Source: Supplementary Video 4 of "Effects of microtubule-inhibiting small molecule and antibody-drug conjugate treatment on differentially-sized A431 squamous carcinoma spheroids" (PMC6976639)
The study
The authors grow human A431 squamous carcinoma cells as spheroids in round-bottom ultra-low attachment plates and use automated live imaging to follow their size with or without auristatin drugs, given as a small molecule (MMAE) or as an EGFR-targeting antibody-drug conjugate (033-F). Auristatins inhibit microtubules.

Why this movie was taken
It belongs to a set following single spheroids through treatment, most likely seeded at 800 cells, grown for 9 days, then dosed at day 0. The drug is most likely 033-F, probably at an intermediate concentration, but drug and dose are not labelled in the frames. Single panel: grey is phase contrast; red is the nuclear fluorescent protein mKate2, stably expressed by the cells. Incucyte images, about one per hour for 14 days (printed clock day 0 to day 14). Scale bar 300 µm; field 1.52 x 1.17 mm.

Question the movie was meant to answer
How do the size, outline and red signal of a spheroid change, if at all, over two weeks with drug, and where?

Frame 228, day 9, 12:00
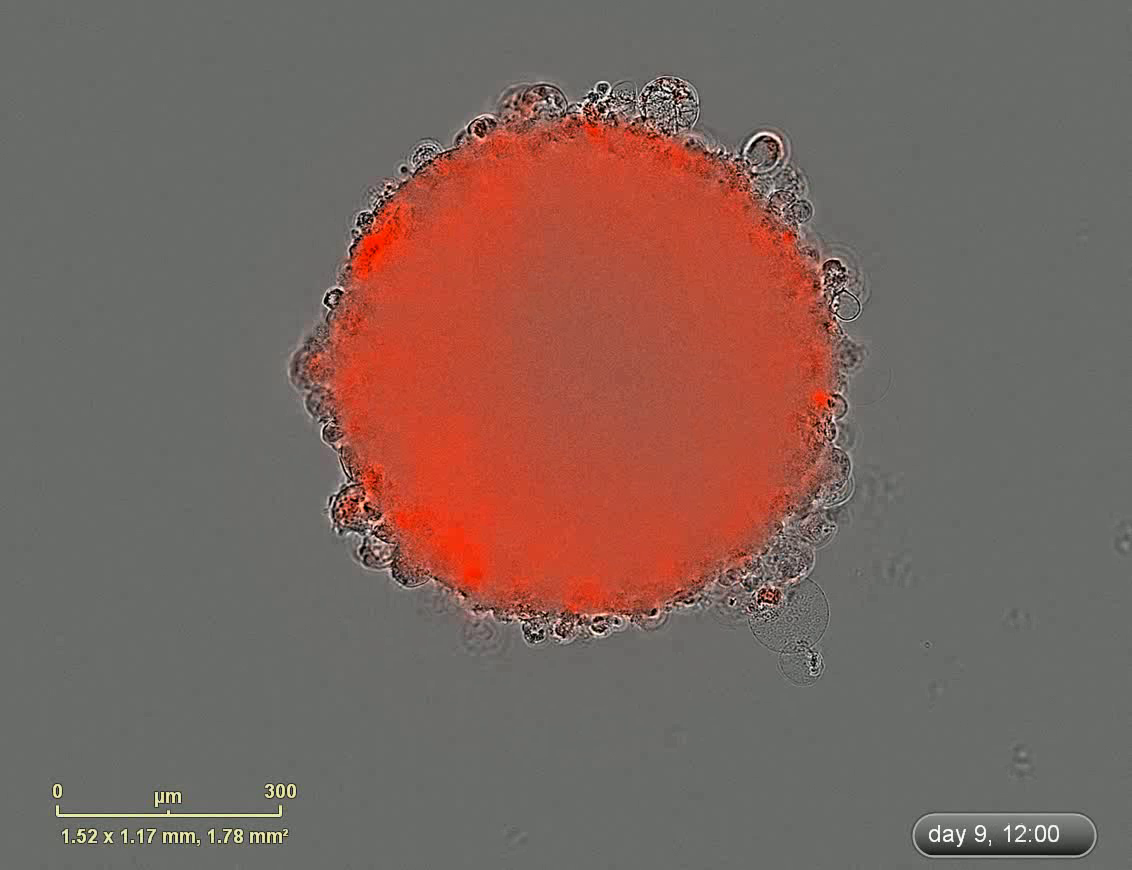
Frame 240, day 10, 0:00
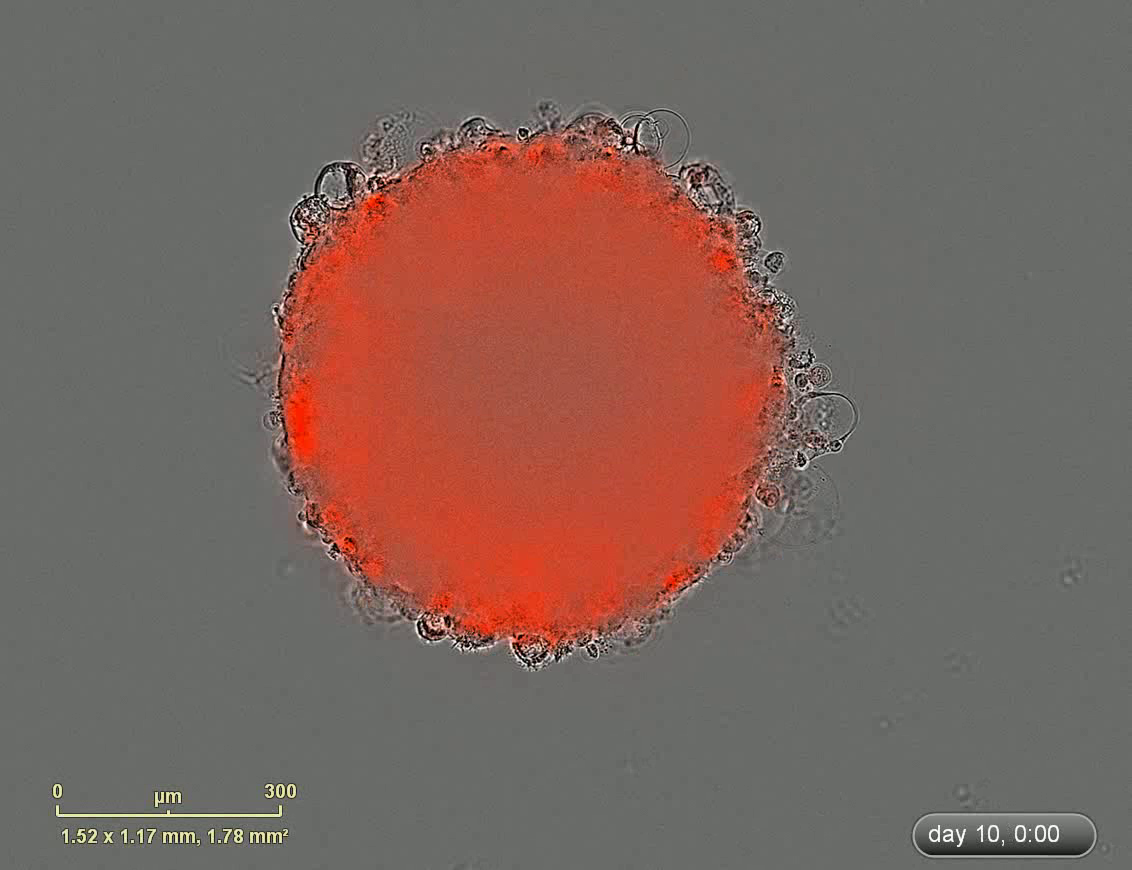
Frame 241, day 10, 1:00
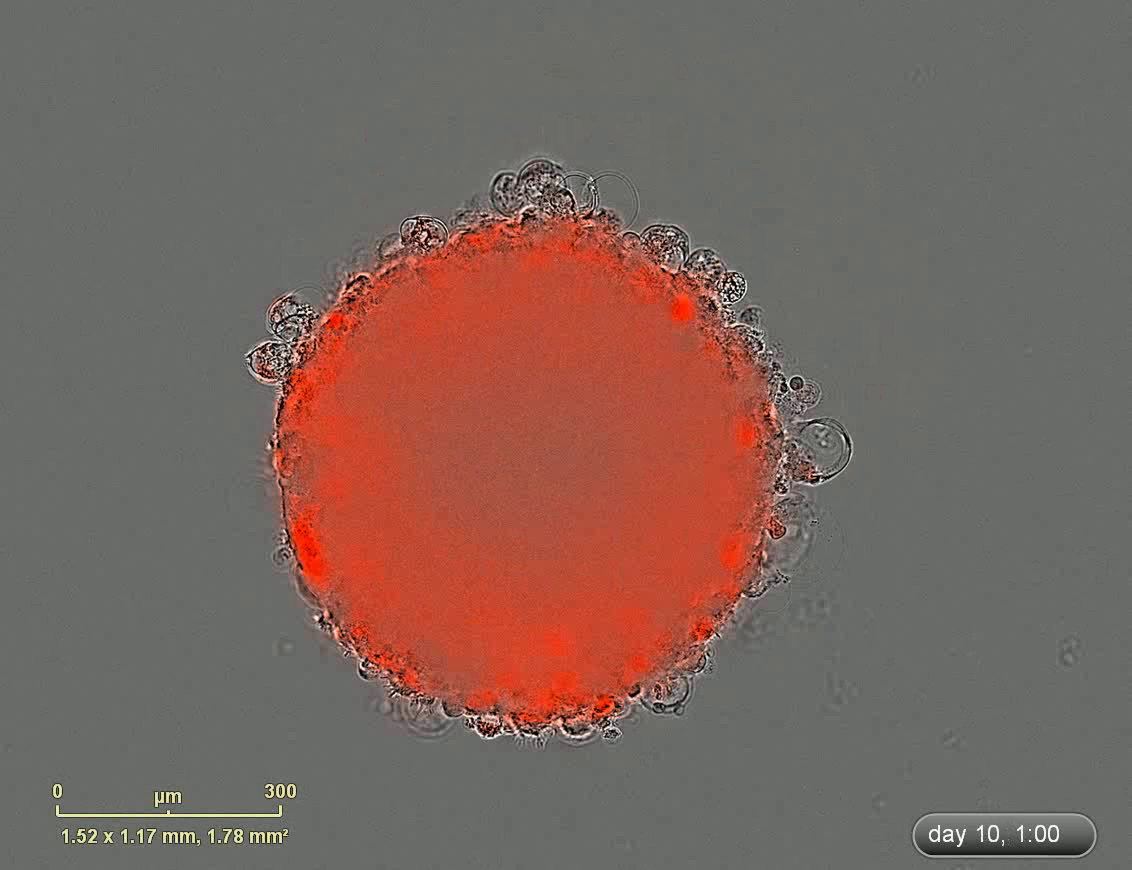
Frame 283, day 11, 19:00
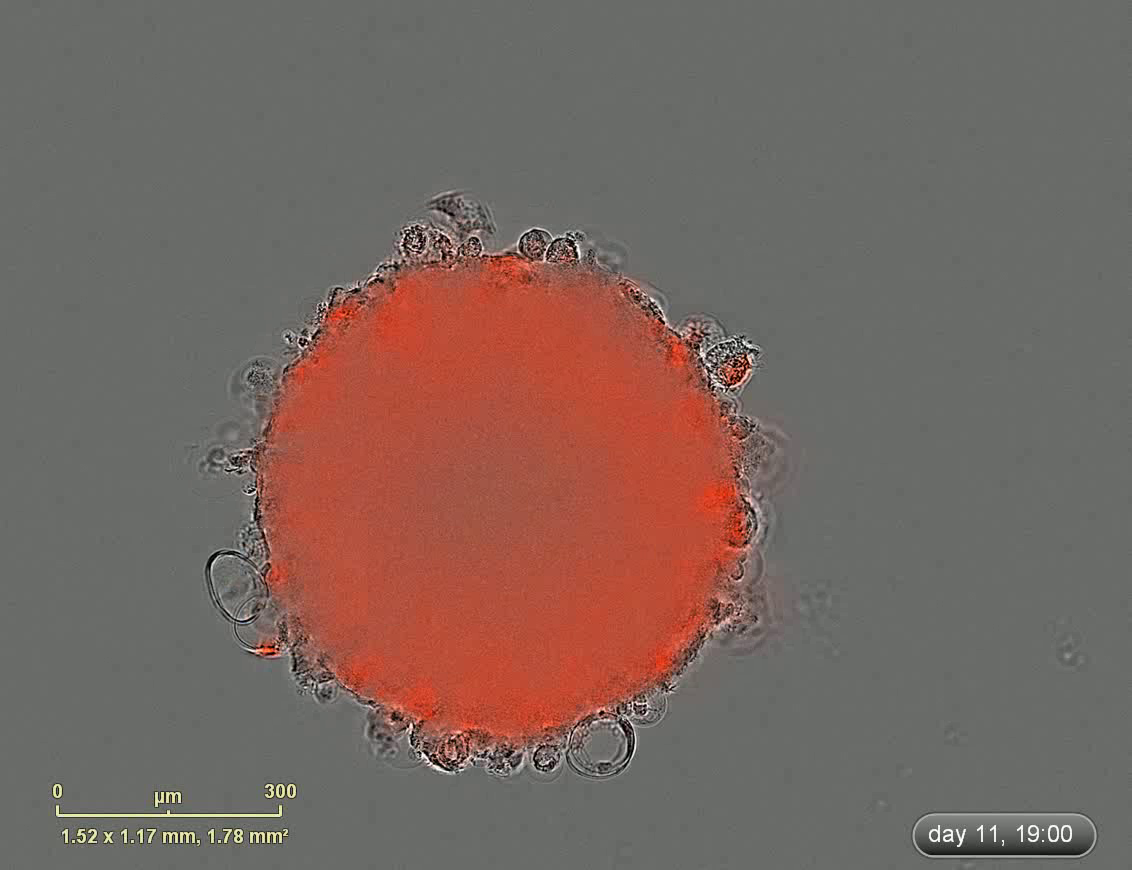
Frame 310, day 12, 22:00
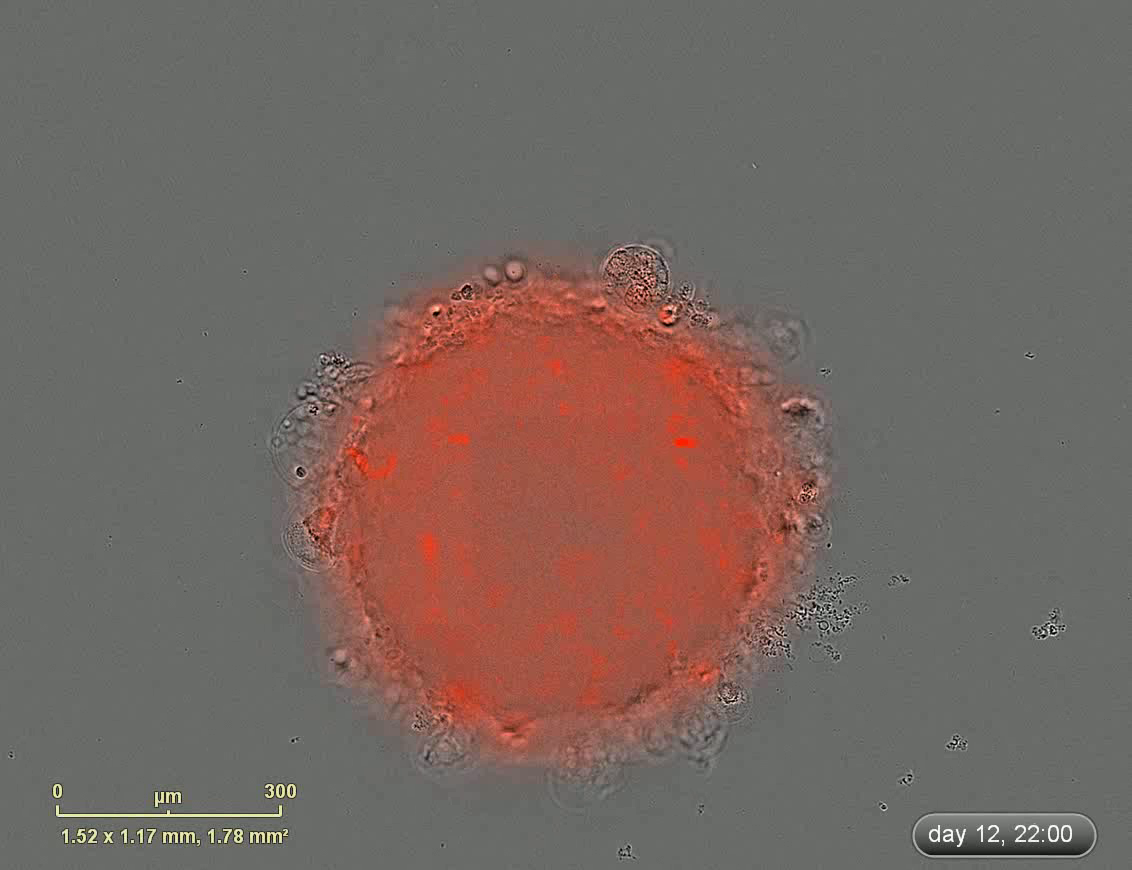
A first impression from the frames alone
Rim blisters grow to about 100 µm, which seems too large for passive swelling of one ordinary A431 cell. Seen: the largest thin-walled rim bodies measure about 50 µm on days 2-4, 70-80 µm on days 5-6 and 90-100 µm from day 7 on, and they stay attached with sharp outlines for hours. Geometry: a 100 µm sphere has about 30 times the surface and about 170 times the volume of an 18 µm cell (assumed size). Known: lipid bilayers stretch only a few percent before rupture, and unfolding of membrane reserves usually adds a limited amount. Inference: these bodies need membrane from elsewhere. Candidates are polyploid giant cells after mitotic slippage, fused neighbours, exocytosed internal membrane, or a fluid-filled dome walled by several flattened cells. The rise in maximum size over days favours continued growth or fusion over simple lytic ballooning.

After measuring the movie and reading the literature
Giant fluid-filled blisters on a drugged tumour spheroid
On one tumour-cell ball kept two weeks in an intermediate dose of a cell-skeleton-poisoning drug, the largest blisters at its edge rise from about 50 µm to 100 µm or more, and the one blister followed from an early stage began as an already very large grainy body about 70 µm wide rather than as an ordinary cell.

The tests that would settle cause and mechanism (membrane and DNA reporters, colour mixing, a death dye, replicate wells, antibody without payload) cannot be run on this movie. What follows is one spheroid.

The first reader saw rim blisters whose largest size rises over days to about 100 µm and argued that one ordinary A431 cell lacks the membrane. The rise is real but less regular than stated. A strict circle finder on 77 sharp frames puts the largest blister at a median of 48 µm on day 2, 64 µm on day 6 and 86 µm on day 11. Against the reader, nothing above 75 µm was detected on day 8, and the maximum drops again on day 13. Hits of 100 µm or more occur in 4 of 77 frames; of these, two are thin pale balloons round a shrunken remnant, one is an oversized fit and one is a walled body. By hand, two further bodies, missed or undersized by the finder because of shape or sampling, reach about 115 µm (frame 286) and 130 x 108 µm (frame 333).

Three bodies were followed. One, A, is granular and vacuolated at about 70 µm (frames 270-272), holds several vacuoles at 276, one main lumen at 277 and is about 115 µm at 286. The next hour a granular body of 74 µm lies at its place, a probable collapse, although rolling of the spheroid is not excluded. The second, B, was clear from its first sighting; the third, C, has a broken link. So the series is seen in 1 of 3. For that body, 18 µm is the wrong starting size: growth from 72 to 115 µm needs about 2.5 times the surface, not 41 times. The puzzle moves to how a 70 µm body arises. Polyploid giants after mitotic slippage are the natural guess (known for microtubule drugs); fused cells or clumps fit too, and septa in some bodies favour several compartments.

The thin balloons resemble secondary necrosis; an antimitotic combination gives single-vacuole ballooning in breast cancer cells, the nearest paper I opened. Size, slow enlargement and the spheroid setting are what is left as new. Entosis and multicellular domes remain open.

At the probable 32 pM dose a few 55-60 µm bodies appear; at 64 nM, debris with granular spheres. With one movie per dose, dose dependence is untested.

Fig. 3A shows this spheroid, probably 1 nM 033-F, with its blisters, unremarked in the text read; several figures and the Methods were not opened. I rate this a new case of a known kind.

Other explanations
1. Lytic or secondary-necrosis ballooning: against it, A was already about 70 µm and enlarged over many hours; for it, the thin balloons round granular remnants, which are 2 of the 4 largest detector hits (222, 287). 15% as the main cause, 60% as part of the mix.
2. Multicellular fluid-filled dome or cyst: for it, septa, cusps and nodules in the frame-334 wall; against it, A's lumen followed internal vacuoles. 20% as main cause; likely for some bodies (B or C).
3. Entosis/cell-in-cell: for it, red crescents and rounded inner bodies (284, 290, 332, 334); against it, most lumens look empty and widefield superposes bodies. 15% contribution, untested.
4. Fusion of neighbouring blisters: no merger of two outer outlines was identified in the 3 followed bodies; untested otherwise. 10%.
5. Defocus or rolling: explains some faint rings and may explain sudden losses (195 to 196, 286 to 287); does not explain sharp walls with contents in successive frames. 5% for the main finding.

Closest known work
Nearest opened: PMC13482291 (keyword passages): Taxol plus BCL-xL antagonist; NOXA-deficient breast cancer cells die by ballooning that starts with 'a unique cytoplasmic vacuole', regulated by Caspase-3/GSDME. Same: antimitotic, single vacuole, balloon. Left as new: size of 100 µm or more, enlargement over many hours, on a spheroid rim, under an EGFR-auristatin conjugate.
PMC11084142 (keyword passages): microtubule-agent-treated cells slip from mitosis to polyploid giant cells; no vacuole passage returned.
Abstracts only: PMC5216131 (GSDME secondary necrosis); PMC7563411 and PMC10907354 (entosis, crescent outer nucleus); PMC12736009, PMC9267113, PMC6335761 (methuosis).
One targeted search for blisters on drug-treated spheroids returned no such report; six searches in all.

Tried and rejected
First parallel circle finder printed nothing. Loose finder gave many false circles; strict one used instead, which misses noncircular domes and overfits some bodies (frame 290). Automatic derotation jumps when the spheroid rolls, so only visually continuous stretches were used. No population lifetimes or growth rates: bodies leave the focal plane. Body C not used for a rate (frames 325-329 blurred). Control movies not matched for focus. Abrupt collapse of A, stated as shown in my first version, is downgraded to probable because rolling is not excluded.

